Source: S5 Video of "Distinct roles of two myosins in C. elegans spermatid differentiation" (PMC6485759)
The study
The authors dissect spermatocytes from C. elegans males, culture them in a medium that supports development through to spermatid release, and film them live. Each secondary spermatocyte goes through meiosis II and gives rise to spermatids, which shed unneeded cell contents into a residual body. They test what two actin-based motors, myosin II and myosin VI, do in this process.

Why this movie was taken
It is part of the description of myosin II in control cells. It starts with two connected secondary spermatocytes from him-5 males (the control strain, used because it yields many males), with no drug treatment. Green is NMY-2::GFP, the heavy chain of non-muscle myosin II. Three panels appear to be: left, transmitted light; middle, green fluorescence; right, overlay. Spinning-disk confocal, focused on the middle of the cells; one frame every 15 s for 50 min, clock printed in each panel. Scale bar 5 µm. Temperature is not stated for this movie.

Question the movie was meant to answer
Where is myosin II in the cells over time, and how does its distribution relate to changes in cell shape?

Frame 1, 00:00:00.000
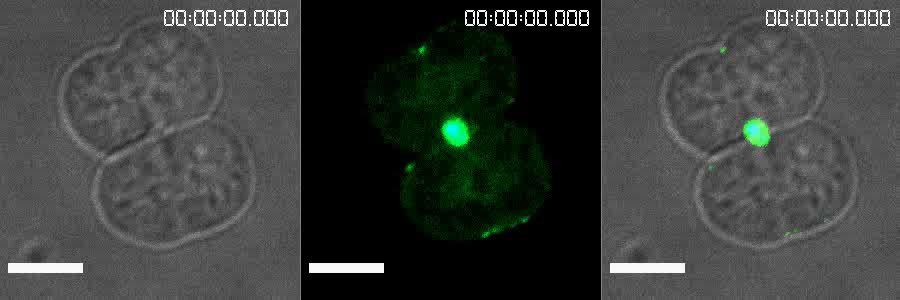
These are two sister secondary spermatocytes from a control male, still joined after meiosis I. Each will divide again, and its haploid spermatids will then discard what they no longer need, including ribosomes, actin and tubulin, into a residual body. Two different jobs therefore follow each other closely: cleaving the cell, and partitioning its contents. Non-muscle myosin II normally pulls on actin filaments to close a cleavage furrow. Following its heavy chain, NMY-2::GFP, through both steps shows whether the motor stays in a ring, spreads over the cortex or is moved elsewhere as the cells change shape.

At this moment most of the concentrated NMY-2 sits in one compact body, nearly 2 µm across, on the boundary between the sisters. It is probably left from the meiosis I contractile ring, now at the intercellular bridge. Dim NMY-2 fills both cytoplasms, apparently an unassembled reserve, and is denser in the middle of each cell than near its ends.

Neither cell is clearly cleaving yet. The upper cell already has a notch in its outer edge with a small NMY-2 focus at it, and the lower cell carries a thin, patchy NMY-2 band along its slightly flattened far edge. These may mark where meiosis II furrows will form, although chromosomes are unlabelled, so the meiotic stage is inferred from shape.

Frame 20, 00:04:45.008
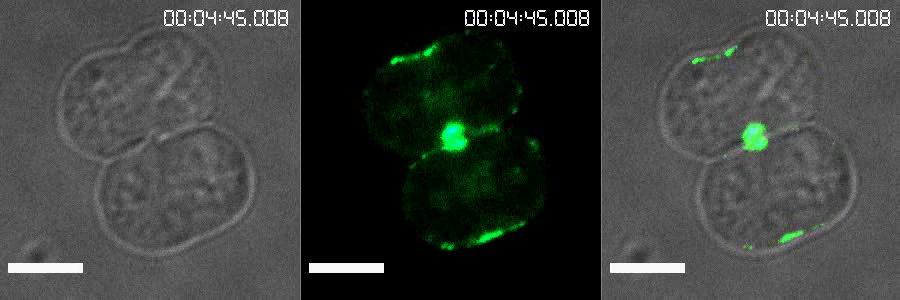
Both sisters are loading myosin II onto their outer cortex before they visibly cleave. For the first two to three minutes NMY-2 patches form and fade there, and the lower cell's band nearly disappears before returning. After about 3:15 the patches persist and merge. The upper cell's single focus becomes a band about 3 µm long, running from the notch along one side of it, while the lower cell gains a thick central patch flanked by smaller ones. This probably reflects NMY-2 assembling into filaments on cortical actin, fed by the cytoplasmic pool.

Neither furrow deepens and the lower sister stays about 10.4 µm long, so this is recruitment, with little net contraction yet. Some NMY-2 also now lines the boundary between the sisters, beside the bridge.

The bridge body, steady until about 4:00, becomes two-lobed. It may be splitting or opening as a ring viewed edge-on; this one plane cannot tell.

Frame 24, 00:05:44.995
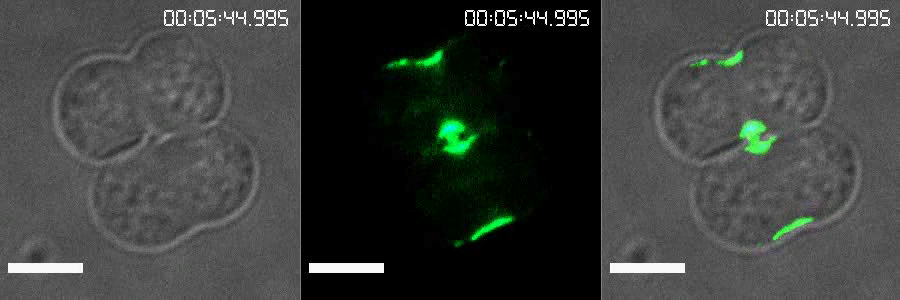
Meiosis II cleavage has now visibly begun in both sisters, nearly in step, with myosin II concentrating where each cell indents. The upper cell's notch deepens, giving it two clear lobes. The lower cell lengthens slightly, and its flattened edge turns concave by about 5:15, then indents further. Its separate NMY-2 patches tighten into one smooth bar about 3 µm long at that indentation, while the upper band brightens at the notch and breaks up farther out.

NMY-2 fades from the other cortex, the sister boundary and the cytoplasm. Filaments are probably being drawn or recruited into the furrows, though bleaching may contribute to the fading.

The bridge body opens from one side, leaving a lobe toward each sister, and the lower lobe extends an arm along the boundary. Each lobe lies roughly opposite an outer band, so the old bridge myosin may supply the inner side of each new contractile ring. One optical plane cannot confirm that the two sides connect.

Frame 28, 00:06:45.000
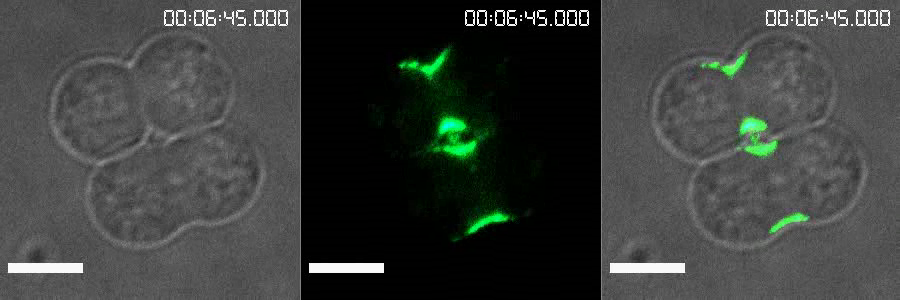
Myosin II is now working as a contractile machine in both cleaving sisters, and the upper one is ahead. Its notch advances by roughly half a micrometre, and the NMY-2 there bends from a nearly flat band into a V that lines both walls of the furrow, brightest at the tip. The lower cell's straight bar bows into an arc as its furrow deepens more slowly, while the cell lengthens to almost 12 µm. Myosin thus stays with the ingressing membrane, as expected if it pulls the cortex inward.

The bridge body continues to split: its two lobes move apart and the link between them thins and dims, leaving a cap on the upper sister's side and a crescent with arms both ways along the boundary on the lower's. Each lobe probably sits at an inner furrow, facing its cell's outer one.

Partitioning of myosin is starting too. Cytoplasmic NMY-2 keeps draining from the end lobes, to less than half its level two minutes earlier, but holds or recovers around the furrows. Bleaching would dim both. The haze joining the upper furrow to its cap therefore probably includes retained cytoplasmic myosin, although out-of-focus ring could add to it.

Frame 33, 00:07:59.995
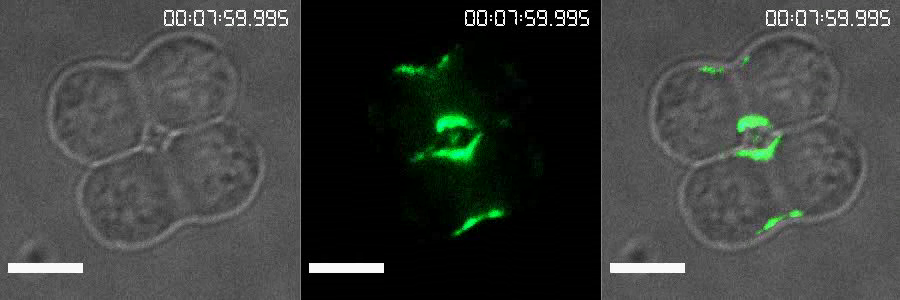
Myosin II is now leaving the tips of the outer furrows while staying concentrated on the inner side of both sisters. In the upper cell, the V of NMY-2 fragments from about 7:30, and by 8:00 its tip has dimmed to a haze between two weaker arms. This notch has stopped deepening and looks slightly broader. The lower cell's bar changes later and less, thinning into two segments near the middle of its concave edge. Local filament disassembly would explain the broken bands, although myosin moving out of focus could contribute; bleaching alone would not spare the inner lobes.

Those lobes spread into opposing crescents around a lens-shaped gap, with a faint NMY-2 spot inside and a small clear space there in transmitted light. They probably line the inner furrows, pulling away from the old bridge.

A faint boundary now crosses the lower cell, as in the upper, but cannot establish complete cleavage.

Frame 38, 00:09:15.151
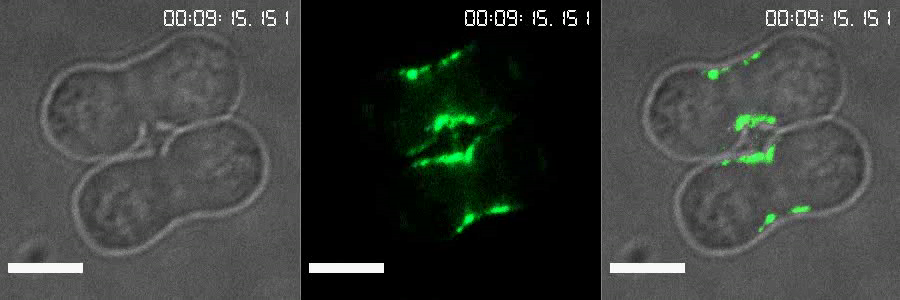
The sisters are not completing cleavage; they stretch into peanut shapes instead. The upper cell's notch eases from about 1.6 to 1.2 µm deep and widens into a smooth saddle. The lower cell's indentation keeps its depth of roughly 0.6 to 0.8 µm but becomes broader as that cell lengthens to about 13 µm. The faint boundary across each cell fades, first in the lower cell and then, by 9:00, in the upper, leaving two lobes that apparently share cytoplasm. The boundaries seen at 8:00 were probably transient, although a slight focus change could hide a thin membrane.

Myosin II stays on the outer cortex but no longer as a continuous band. NMY-2 gathers into separate clumps flanking the former furrow tips, including a bright one in the upper cell by 9:15. Loss of a continuous contractile network could let cortical tension ease the furrow. In the cytoplasm NMY-2 is now almost confined to the middle, several times brighter there than in the lobes.

The inner crescents flatten and become beaded, and thin NMY-2 strands extend along both facing membranes. Myosin is probably spreading outward from the old bridge, where a faint spot remains in the gap.

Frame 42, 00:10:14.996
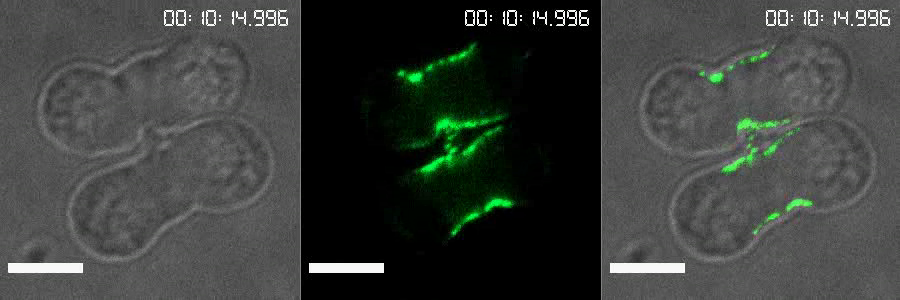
Each sister is stretching further and new indentations appear at the edge of a lobe, so the shape of a prospective spermatid with a middle zone beside it is emerging. The upper cell's saddle sharpens again into a notch where its bright NMY-2 clump sits, at one lobe border, and the cortex beyond it becomes gently convex. The lower cell lengthens by almost a micrometre to about 14 µm, and its outer indentation shifts to the border of one lobe and deepens from about 0.8 to 1.2 µm. The old mid-cell furrows are thus being replaced rather than resumed. Myosin is present at both new bends, but whether it pulls them in or collects there cannot be told.

Myosin II also spreads along the middle cortex. The upper cell's outer NMY-2 becomes a longer beaded row anchored by its clump, and the lower cell's two outer patches lengthen and nearly rejoin.

Between the sisters, the inner crescents straighten into thin bands along the facing membranes, while the lower one divides in two. The faint spot in the gap becomes a column of beads linking the sisters, probably myosin on the wall of the persisting bridge.

The rounded lobes remain almost free of NMY-2, so myosin is confined to the region between prospective spermatids, possibly where the residual body will form.

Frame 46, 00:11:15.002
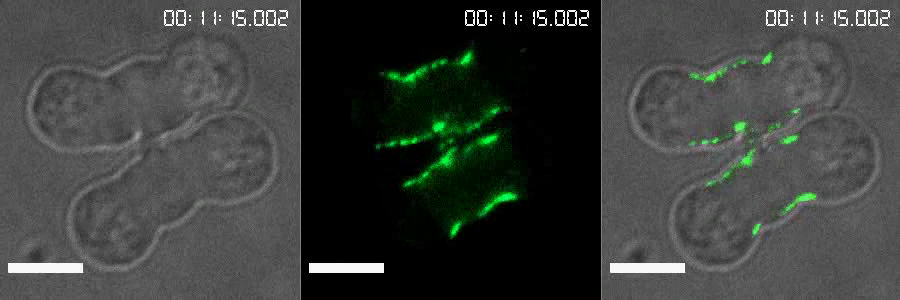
Each sister is now becoming a three-part cell, with two rounded prospective spermatids and a middle zone, and myosin II is moving towards the borders between them. On the upper cell's outer cortex, the bright clump thins into a beaded row while a new NMY-2 accumulation forms at the opposite end by 11:00, next to the other lobe. The lower cell's outer patches briefly rejoin, then separate again, leaving a compact spot at one lobe border and a brighter bar towards the other. Indentations lie near these ends, the clearest about 1.5 µm deep, and the upper cell's outer edge between them is already slightly convex. Myosin may be flowing along the cortex to the borders or assembling there.

Along the facing membranes, the beaded NMY-2 bands lengthen past the bridge towards the other pair of lobes. The bead column in the bridge fades, leaving one round clump on the upper sister's side.

Dim cytoplasmic NMY-2 fills only the middle zone, while granular contents lie mainly in the lobes. This strengthens the idea that the middle is the forming residual body, although no spermatid is separating yet.

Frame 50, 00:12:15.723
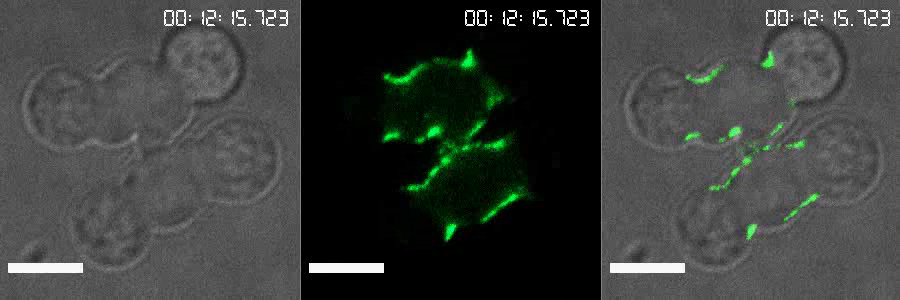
The residual body is now taking shape in each sister, as the middle zone swells outward between two rounding spermatids. In the upper cell, the slightly convex outer edge between the lobes grows into a clear dome by 11:45, while the indentations beside it sharpen. The lower cell follows, its middle clearly convex by 12:15. The jump at 12:15 partly reflects a focus change, with one upper spermatid now dark-rimmed, but the bulging began before it.

Myosin II increasingly marks the necks rather than the whole middle cortex. NMY-2 forms compact wedges at one outer corner of each cell, and the upper cell's inner band breaks into separate pieces, one at a lobe border. At that cell's other inner border, a spot broadens into a patch extending into the neck, possibly a tilted ring. Myosin may be narrowing these necks, or collecting where the cortex already bends; timing cannot yet separate these.

Beaded NMY-2 still links the sisters at the bridge, and all four spermatids remain attached.

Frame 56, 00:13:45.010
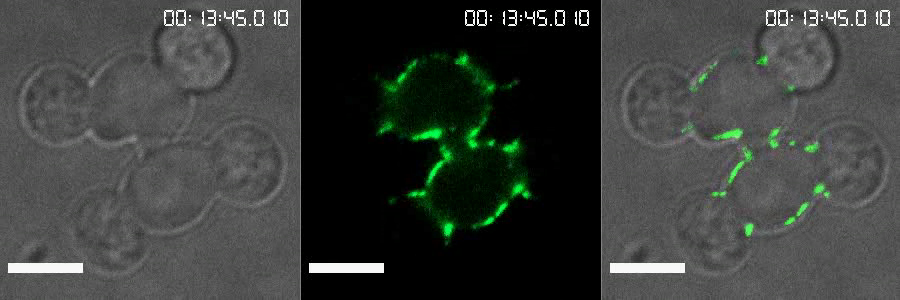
Each sister is now pinching its spermatids away from a rounding residual body. The lower cell's middle rounds up over about a minute and its outer NMY-2 bar bows and breaks into segments; the spermatids become near-spherical buds. The upper cell's neck opposite the dark-rimmed spermatid narrows from roughly 4 to 3 µm between its NMY-2 ends, and the lower cell's necks narrow less.

Myosin II marks the necks and much of the residual-body cortex, but the brightness at a neck does not track its narrowing. In that narrowest upper neck, NMY-2 dims to spots and haze. The patch I called a possible tilted ring condenses into a spot and, by 13:30, gains a thin tail along the spermatid base. Similar tails flank the lower cell's necks, perhaps spermatid cortical myosin being drawn back.

The bridge's bead column clears, leaving NMY-2 along two side walls with cytoplasmic signal between. The residual bodies probably share an open, slightly widening channel. No spermatid has detached.

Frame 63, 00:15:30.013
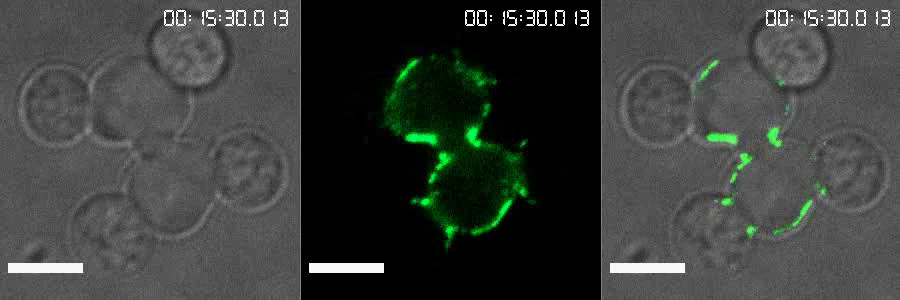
The sisters are finishing the sorting of myosin II into their residual bodies, while the necks to the spermatids narrow and lose much of their NMY-2. In the lower cell the paired neck spots draw closer by roughly half a micrometre, and the thin tail beside one neck shortens after about 14:15 until mostly a spot remains. That supports my earlier guess that spermatid cortical myosin is drawn back.

At the lower cell's other neck, the wedges shrink to haze and specks. In the upper cell, the spots flanking the spermatid opposite the dark-rimmed one fade by 15:00, replaced by a diffuse NMY-2 arc continuing the residual body's curve across that spermatid's base. A separating cortex or membrane may be forming there, though an out-of-focus neck ring could look the same.

Elsewhere, the lower cell's outer segments merge into a smooth arc, and NMY-2 thickens at the bridge walls. The bridge stays about 2 µm wide, so this myosin is not closing it. All four spermatids still touch their residual bodies.

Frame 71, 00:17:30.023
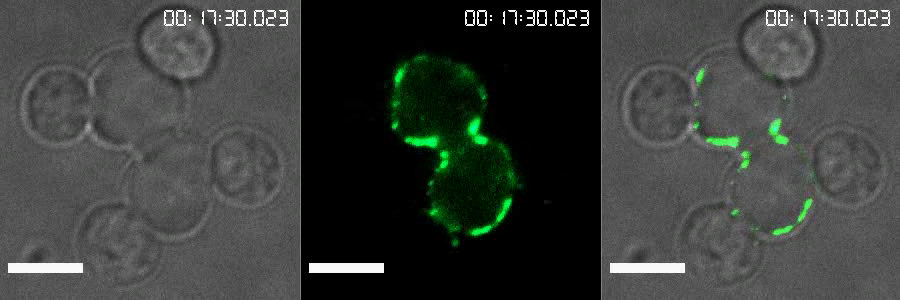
The residual bodies are closing off their myosin-containing cortex as the last neck-associated NMY-2 is lost from the spermatid side. The diffuse arc across the spermatid opposite the dark-rimmed one sharpens by 17:15 into a thin, beaded, convex line continuous with the residual-body outline. This strengthens the idea that a separating cortex is forming there, although a focus shift could also sharpen it. Beside the dark-rimmed spermatid and at the lower cell's outermost neck, wedges and tails shrink until NMY-2 likewise follows the curve. The remaining neck lags, still keeping a spot and a small dot where its tails were.

NMY-2 is fading at the necks as they finish, so strong local myosin contraction seems unlikely to drive this last step. Complete membrane separation cannot be judged: all four spermatids still touch.

The residual bodies still share an open bridge, although the thick NMY-2 on its walls breaks into separate pieces. The upper cell's outer bar shortens and the lower's smooth arc splits again, showing that cortical filaments keep rearranging.

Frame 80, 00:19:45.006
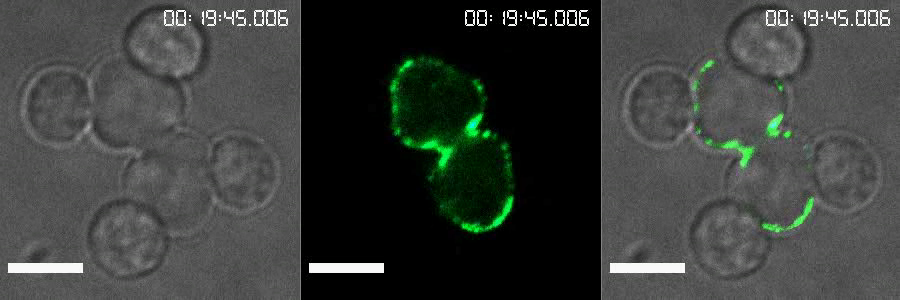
The last lagging neck has now lost its concentrated myosin II, and all four spermatids have almost no NMY-2. By 18:00 its spot and outlying dot give way to diffuse haze, which fades over the next minute, leaving a flattened, NMY-2-poor face on the residual body. From 18:30 that spermatid becomes round, sharp and dark-rimmed and shifts slightly, as if moving to another focal height. Losing a tether could free it to move, but it remains in contact, so complete separation is still unproven.

Myosin stays with the residual bodies and keeps rearranging there. In the upper one, NMY-2 spreads into a nearly continuous beaded line along the base of the spermatid opposite the first dark-rimmed one. At the bridge, the separate wall pieces on one side join into a V, while beads extend from the other along the lower residual body. The clear gap between the walls narrows from about 2 to 1.5 µm, but the outer waist does not narrow with it. Thickening of the wall myosin therefore explains the change better than constriction of the bridge, and hazy cytoplasmic signal still spans it.

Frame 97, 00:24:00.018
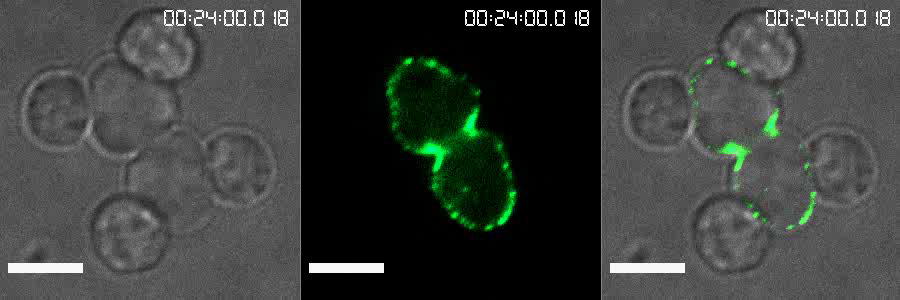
The residual bodies are evening out their myosin II cortex now that spermatid partitioning is essentially over. The NMY-2-poor face the lower body kept beside the last-necked spermatid first gains haze, then from about 22:30 a row of beads that nearly closes the outline. The upper body similarly gains beads across the base of its dark-rimmed spermatid. The lower body's smooth outer arc meanwhile shortens and breaks into beads at one end. Filaments probably spread from that arc or reassemble locally from the cytoplasmic pool, although a focus change could also sharpen the beads.

The spermatids stay almost free of NMY-2, so this cortex belongs to the residual bodies. All four still touch, with no visible detachment.

At the bridge, NMY-2 compacts into thick wedges on both walls. The gap between them fluctuates around 1.5 to 1.8 µm without sustained narrowing, and haze still spans it, so dense myosin here is not constricting the bridge. It may be bracing it rather than closing it.

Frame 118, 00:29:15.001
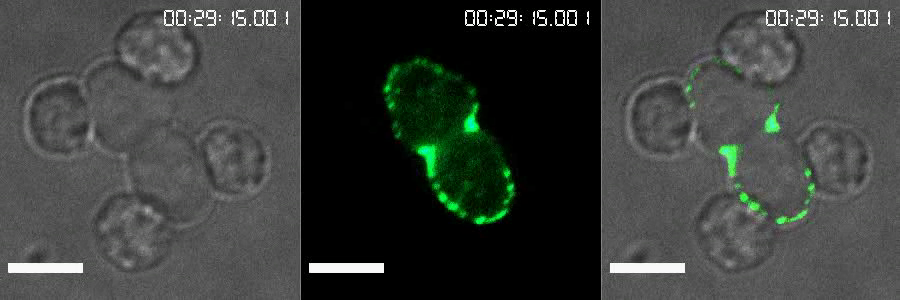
With the spermatids partitioned, the residual bodies keep remodelling their myosin II cortex, and the bridge between them is slowly opening. The gap between the NMY-2 wedges widens steadily from about 1.8 to 2.3 µm, with haze still spanning it. One wedge shrinks from its upper-body arm while keeping its lower-body arm, and the other compacts into a triangle. Concentrated myosin is therefore neither closing the bridge nor holding its width, which weakens the bracing idea.

The two bodies now differ. The lower one loads more NMY-2 along the base of the last-necked spermatid, where small beads become large clumps. Its smooth outer arc moves or reassembles around the outer end by about 25:00, then breaks into segments. A small internal spot nears the same spermatid base until about 27:30 and is then lost from view, perhaps joining the cortex. The upper body's beads become sparser, leaving a nearly bare stretch beside the bridge, so filaments there probably disassembled. A focus shift near 28:30 could exaggerate some of this.

The spermatids remain nearly NMY-2-free and all still touch their residual bodies.

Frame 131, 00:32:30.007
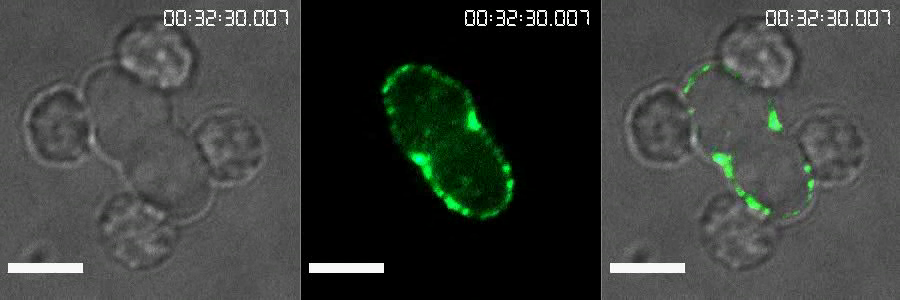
The two residual bodies are merging into one, as the bridge between them opens faster. The NMY-2 wedges on its walls move apart and the gap grows from roughly 2.3 to 3.2 µm, about three times faster than in the previous minutes, while the pinched waist flattens toward a single oval. The progressive change is more convincing than a focus jump, though drift could contribute. The cortex probably relaxes as surface tension rounds up the shared volume. Dense wall myosin clearly does not prevent this.

Myosin II keeps redistributing along this joint cortex. One wedge's lower-body arm merges with the clumps along the last-necked spermatid's base into a nearly continuous band, while the outer arc thins from about 31:00. Fine beads refill part of the upper body's sparse cortex. A few NMY-2 spots appear inside the upper body from 30:15 and mostly vanish by 32:30, perhaps transient clusters or grazed surface cortex.

The spermatids remain nearly NMY-2-free and in contact.

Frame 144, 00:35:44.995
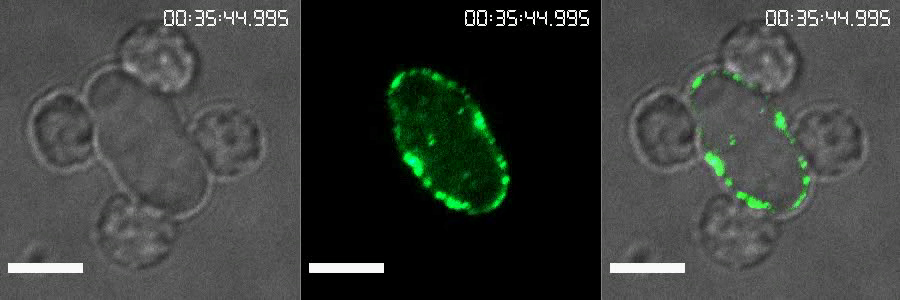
The residual bodies, already open to each other through the bridge, have now rounded into what looks like one smooth oval. The old waist flattens mostly by about 34:45, and the facing NMY-2 wedges move apart by about another micrometre. This supports my earlier reading of merging rather than focus drift. The wedges flatten against the cortex and the larger becomes a thick bar, yet neither holds an indentation. Dense myosin here therefore no longer makes a furrow, probably because it is not linked into a tense ring.

The bridge remnant may also be shedding myosin. At 33:00 a short row of NMY-2 spots reaches inward from the larger wedge; the spots then separate, and a small, fading cluster remains inside by 35:45. Detached filament clumps would fit, although out-of-plane cortex cannot be excluded.

Elsewhere, the band along the last-necked spermatid's base separates from the wedge, and bars strengthen at both ends of the oval. The spermatids, still touching, remain nearly NMY-2-free.

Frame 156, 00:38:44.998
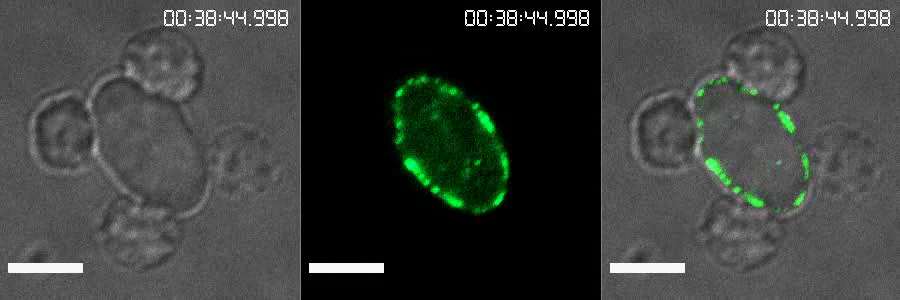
One of the lower sister's spermatids is now probably free of the residual body, the first good sign of release in this movie. From about 36:45 the spermatid beside the lower body, not the last-necked one, shifts outward by between one and two micrometres. It then wavers in position and blurs out of the focal plane while its neighbours stay put. A thin tether cannot be excluded. NMY-2 does not surge or form a ring on the facing cortex, where beads merely merge into a smoother bar. Myosin contraction is therefore unlikely to drive the departure; more likely the connection had already gone and weak adhesion gave way.

The shared residual body rounds slightly. Both old bridge wedges flatten further into bars, and the larger thins as it rejoins the row along the last-necked spermatid's base, so myosin is still dispersing along the cortex. The internal cluster I suggested was shed from the bridge is lost by 36:45; other small spots come and go.

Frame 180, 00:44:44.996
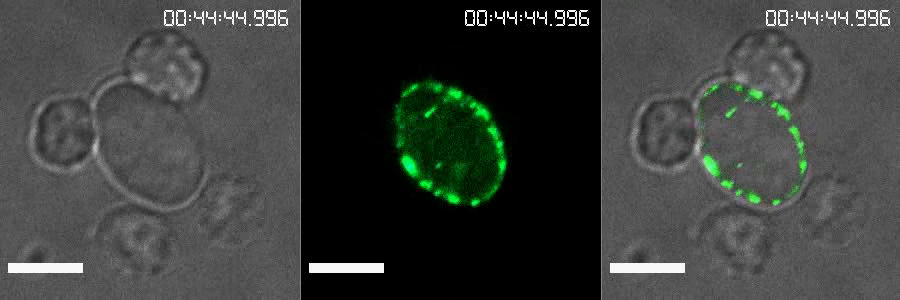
Spermatid release is now clear for one of the lower sister's cells. The spermatid that shifted away earlier drifts farther until, around 41:45, roughly 2 µm of medium separates it from the residual body. It then wanders back to the body's outer end by 42:45, moving in and out of focus. This rules out a short, stiff tether, though not a fine, slack one. C. elegans spermatids are not motile before activation, so it probably drifts passively. It carries no visible NMY-2, and no ring forms where it left. The last-necked spermatid may be following: by 44:45 it has blurred and shifted slightly outward. Both upper-sister spermatids still touch.

The residual body shortens from about 10.8 to 9.6 µm and becomes rounder, probably under cortical and surface tension. Its NMY-2 breaks up further into beads: one old bridge wedge becomes a beaded row, while the other persists as a bright clump without indenting the surface. The cortex beside the upper sister's other spermatid, opposite the one that first became dark-rimmed, turns hazy and weak. A rod about 1 µm long inside the body may be a loose filament bundle.

